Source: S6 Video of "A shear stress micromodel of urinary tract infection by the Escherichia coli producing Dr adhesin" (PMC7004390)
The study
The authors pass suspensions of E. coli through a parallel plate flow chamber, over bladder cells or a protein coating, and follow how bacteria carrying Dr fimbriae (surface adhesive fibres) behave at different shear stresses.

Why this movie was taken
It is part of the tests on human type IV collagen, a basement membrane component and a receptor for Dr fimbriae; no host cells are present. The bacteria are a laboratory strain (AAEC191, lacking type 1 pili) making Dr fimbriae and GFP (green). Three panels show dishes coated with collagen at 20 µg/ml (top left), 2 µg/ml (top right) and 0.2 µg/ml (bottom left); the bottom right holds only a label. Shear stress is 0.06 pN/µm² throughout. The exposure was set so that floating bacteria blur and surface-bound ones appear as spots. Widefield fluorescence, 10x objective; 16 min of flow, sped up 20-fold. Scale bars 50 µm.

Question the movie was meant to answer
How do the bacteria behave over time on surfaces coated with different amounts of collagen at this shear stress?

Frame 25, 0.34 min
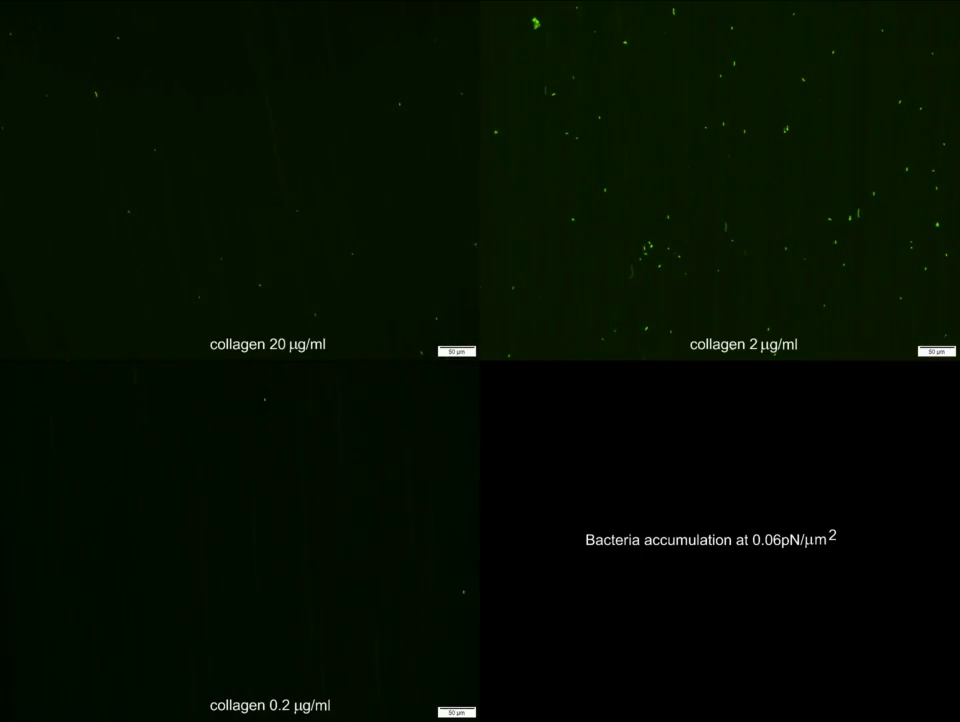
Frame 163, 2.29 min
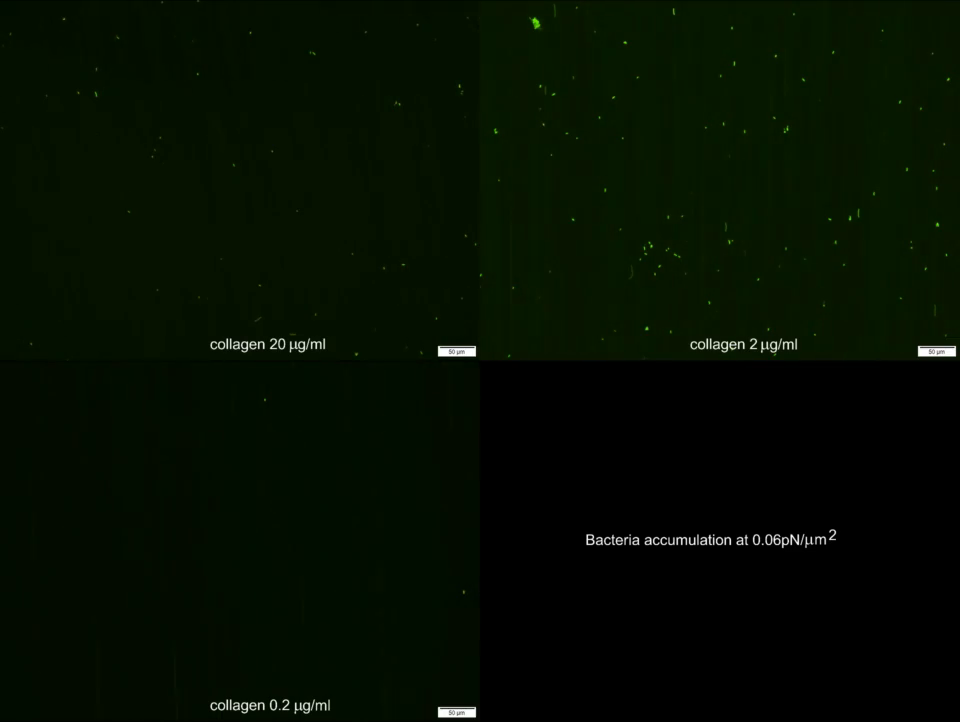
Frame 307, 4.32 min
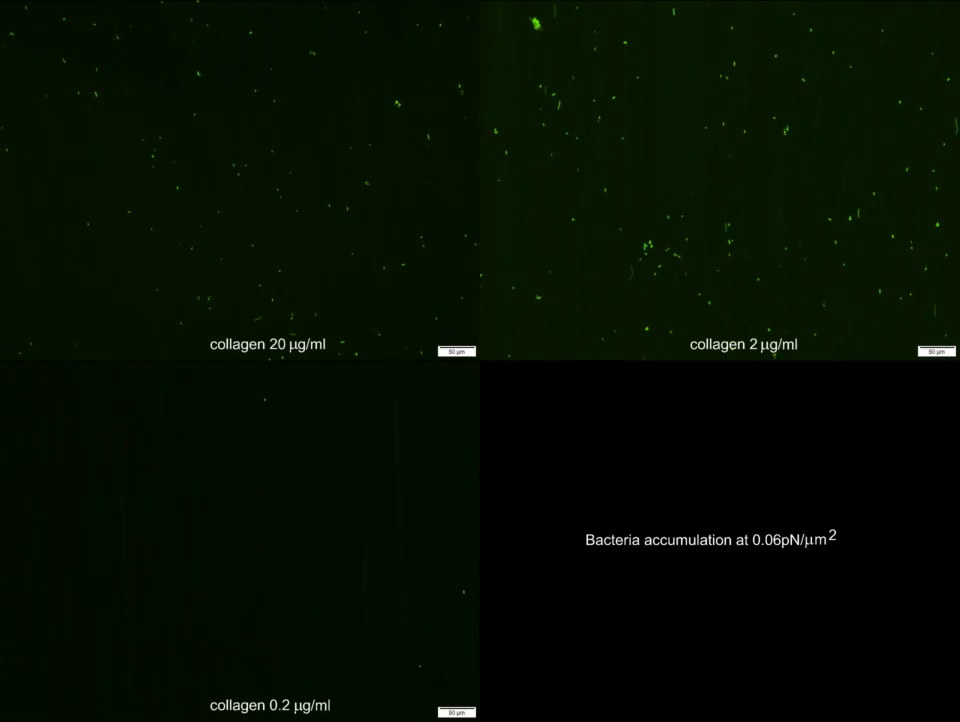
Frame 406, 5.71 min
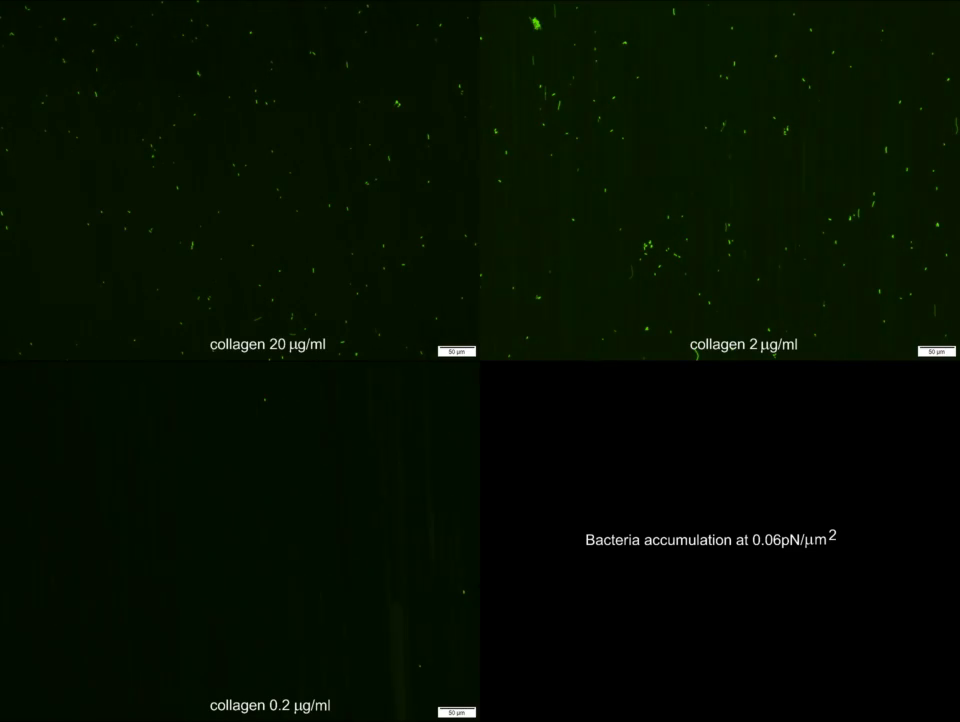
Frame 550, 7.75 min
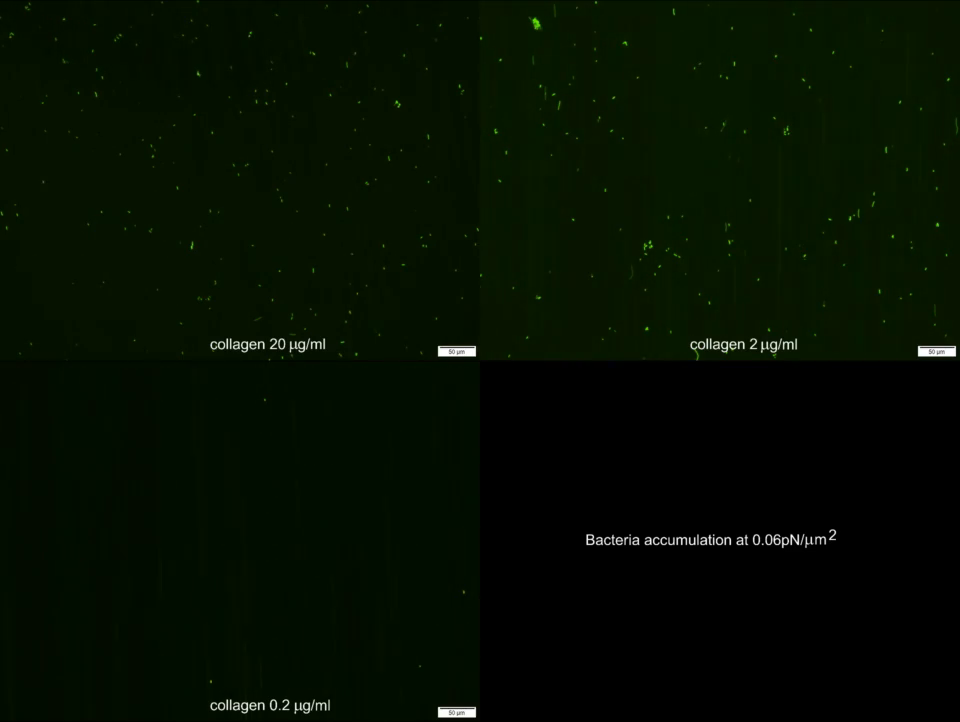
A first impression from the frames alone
Capture falls off a cliff between 2 and 0.2 µg/ml instead of scaling with coating dose. Seen: the net gain is about 300 cells on 20 µg/ml, about 130 on 2 µg/ml and three on 0.2 µg/ml. The first tenfold dilution costs about a factor of two, and the second about fortyfold. Inference: if a passing cell needed only one DraE-collagen bond, capture should follow site density more evenly. A steep drop suggests several sites must lie within reach of the fimbriae before drag carries the cell on, a multivalent threshold. The companion movies at 0.01 pN/µm², where 2 and 20 µg/ml end nearly level and 0.2 µg/ml gains about 60, suggest that shear moves the threshold. Limits: one field per dose, delivery not matched, collagen adsorption may not be linear with coating concentration, and the 0.2 µg/ml count is close to the number of stationary spots on uncoated plastic.

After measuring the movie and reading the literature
Bacteria barely stick to sparsest collagen under flow
In one filmed dish per coating, a gentle flow left 266, 105 and 3 newly stuck bacteria on collagen of 20, 2 and 0.2 µg/ml; the source paper already plots this steep drop and attributes it to bacteria needing many bonds to hold on, though how much collagen each dish really carried was not measured.

Dr fimbriae are long chains of sticky subunits, and each can hold collagen IV. A cell drifting along a coated wall has a brief moment to make enough bonds before drag carries it away.

First, what could not be tested: how much collagen each dish carried, captures per passing cell, and repeat dishes. The movie shows one dish per dose, so the cause is untested.

The observation is right. Stationary spots rise by 266 on 20 µg/ml, 105 on 2 and 3 on 0.2 between frames 25 and 1121, much the same at four detection thresholds. The first dilution costs 2.5-fold and the second 35-fold (12 to 172 from counting error). All three late arrivals on the sparse coating are visible and stay. Passing streaks show that bacteria reached that dish. Uncoated plastic and Dr-negative cells gain none.

That the second step exceeds the tenfold dilution is less firm. Counting error alone gives P = 0.009, but 30% scatter between dishes gives 0.05 and 50% gives 0.10. One-site models fitted to the denser coatings predict 13 to 15 cells at 0.2 µg/ml, not 3, with the same weakness and assuming adsorption follows coating concentration.

S5, at lower shear, goes against a steep drop: 2 and 20 µg/ml are equal and 0.2 is 7-fold lower. That shear shifts the drop is a ratio of 4.8 between the two movies, which is compatible with no change at 30% dish scatter.

The multivalent reading is partly supported. In Fig 4B fewer contacts mature on sparse collagen, about half against about 0.87 at 2 µg/ml. But at 0.2 µg/ml that fraction is the same at both shears, while detected attachments fall from about 93 to about 8. The loss comes mostly before a contact is seen, so a minimum contact time for a first bond and non-linear collagen adsorption remain live rivals.

The source paper already has this. Fig 4A plots these conditions, Fig 4B averages 12 replicates with the same drop, and the text says lowering collagen 'highly supports the involvement of multivalent binding'. Its Discussion says faster flow requires more adhesin-receptor complexes, and Fig 8 draws that model for bladder cells. Steep dependence of multivalent binding on receptor density is well known. What is left is whether shear raises the number of sites needed; two movies with one dish per dose cannot say. I score it low: real and already reported.

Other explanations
1. Adsorbed collagen not proportional to coating concentration (about 30%). For: never measured; overnight coating at 4 °C then BSA block; sparse collagen may be patchy or less active. Against: it is a property of the dish, yet the same nominal coating loses 7-fold at 0.01 and 35-fold at 0.06. Not decisive: different dishes, and that difference is not significant with 30% dish scatter.
2. One bond needing a minimum contact time (about 20%, may overlap). For: at 0.2 µg/ml shear cuts attachments far more than efficiency; such kinetics are measured for an antibody-antigen pair. Against: in that study single-bond captures scaled in proportion to ligand, so it does not by itself give a steeper-than-dose drop.
3. Supply-limited capture at high dose, one-site capture at low dose, with dish scatter (about 15%). For: explains the equal 2 and 20 µg/ml and 7-fold step at 0.01; with 50% scatter per dish, 3 cells is not clearly too few (P = 0.04-0.10). Against: predicts 13-15 cells at 0.06, and Fig 4B averages 12 replicates.
4. Poor delivery or focus in the 0.2 dish (<5%). Against: streaks and sharp fixed spots throughout.
5. Counting artefact behind the large drop (<5%). Against: same at four thresholds and in Fig 4A/B.
These overlap, so the figures do not sum to 100%.

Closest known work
Nearest: PMC7004390 (opened; source paper): same runs, same dose and shear dependence, same multivalent reading. Left over: only the comparison with a tenfold dose step, which one dish per dose does not settle.
PMC10077582 (opened): superselective multivalent binding, bound amount rising faster than receptor density. Same principle; no bacteria under shear in the passages read.
PMC9279479 (opened): influenza virus binding and entry rise steeply above a receptor-density threshold. Receptor density measured; no shear in the passages read.
PMC5059681 (opened): single-bond capture of beads in a laminar flow chamber is proportional to ligand over an eightfold range and needs a minimum encounter time. One-bond benchmark and rival.
PMC10383686 (opened): type 1 fimbriated E. coli in a similar chamber, different receptor densities; sedimentation and transport affect how many bind. Different adhesin.
PMC13608002 (opened): later Dr envelope study with flow on glass and polystyrene; no collagen dose series in the passages read.
PMC7037340 (opened): platelets on collagen coatings level off with coating dose; different cells.

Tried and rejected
Detection threshold (four levels): same result. Duplicate frames: none consecutive. Lack of delivery to the 0.2 dish: streaks present. Post-capture loss as the cause of the low 0.2 count: 0 of 3 tracked arrivals lost, but arrivals shorter than a window are missed. Dish scatter as a cause: cannot be rejected for the steeper-than-tenfold part at 30-50% scatter; rejected as a cause of the whole drop only by the size of it and by Fig 4B.
Against my own measurements: S5's 2 µg/ml tracks were broken (800 'new', 4 of 19 initial kept), probably registration or focus change, so I used spot counts there. The exponential one-site fit to S5 could not be solved because 2 and 20 µg/ml are equal. My 20 µg/ml counts (281-295) are below Fig 4A's about 450; the panel is about 632 µm wide by its scale bar (38 px = 50 µm) against a 696 µm field and I masked borders and labels, which explains only part of the gap. Captures were not normalised to near-wall passages.

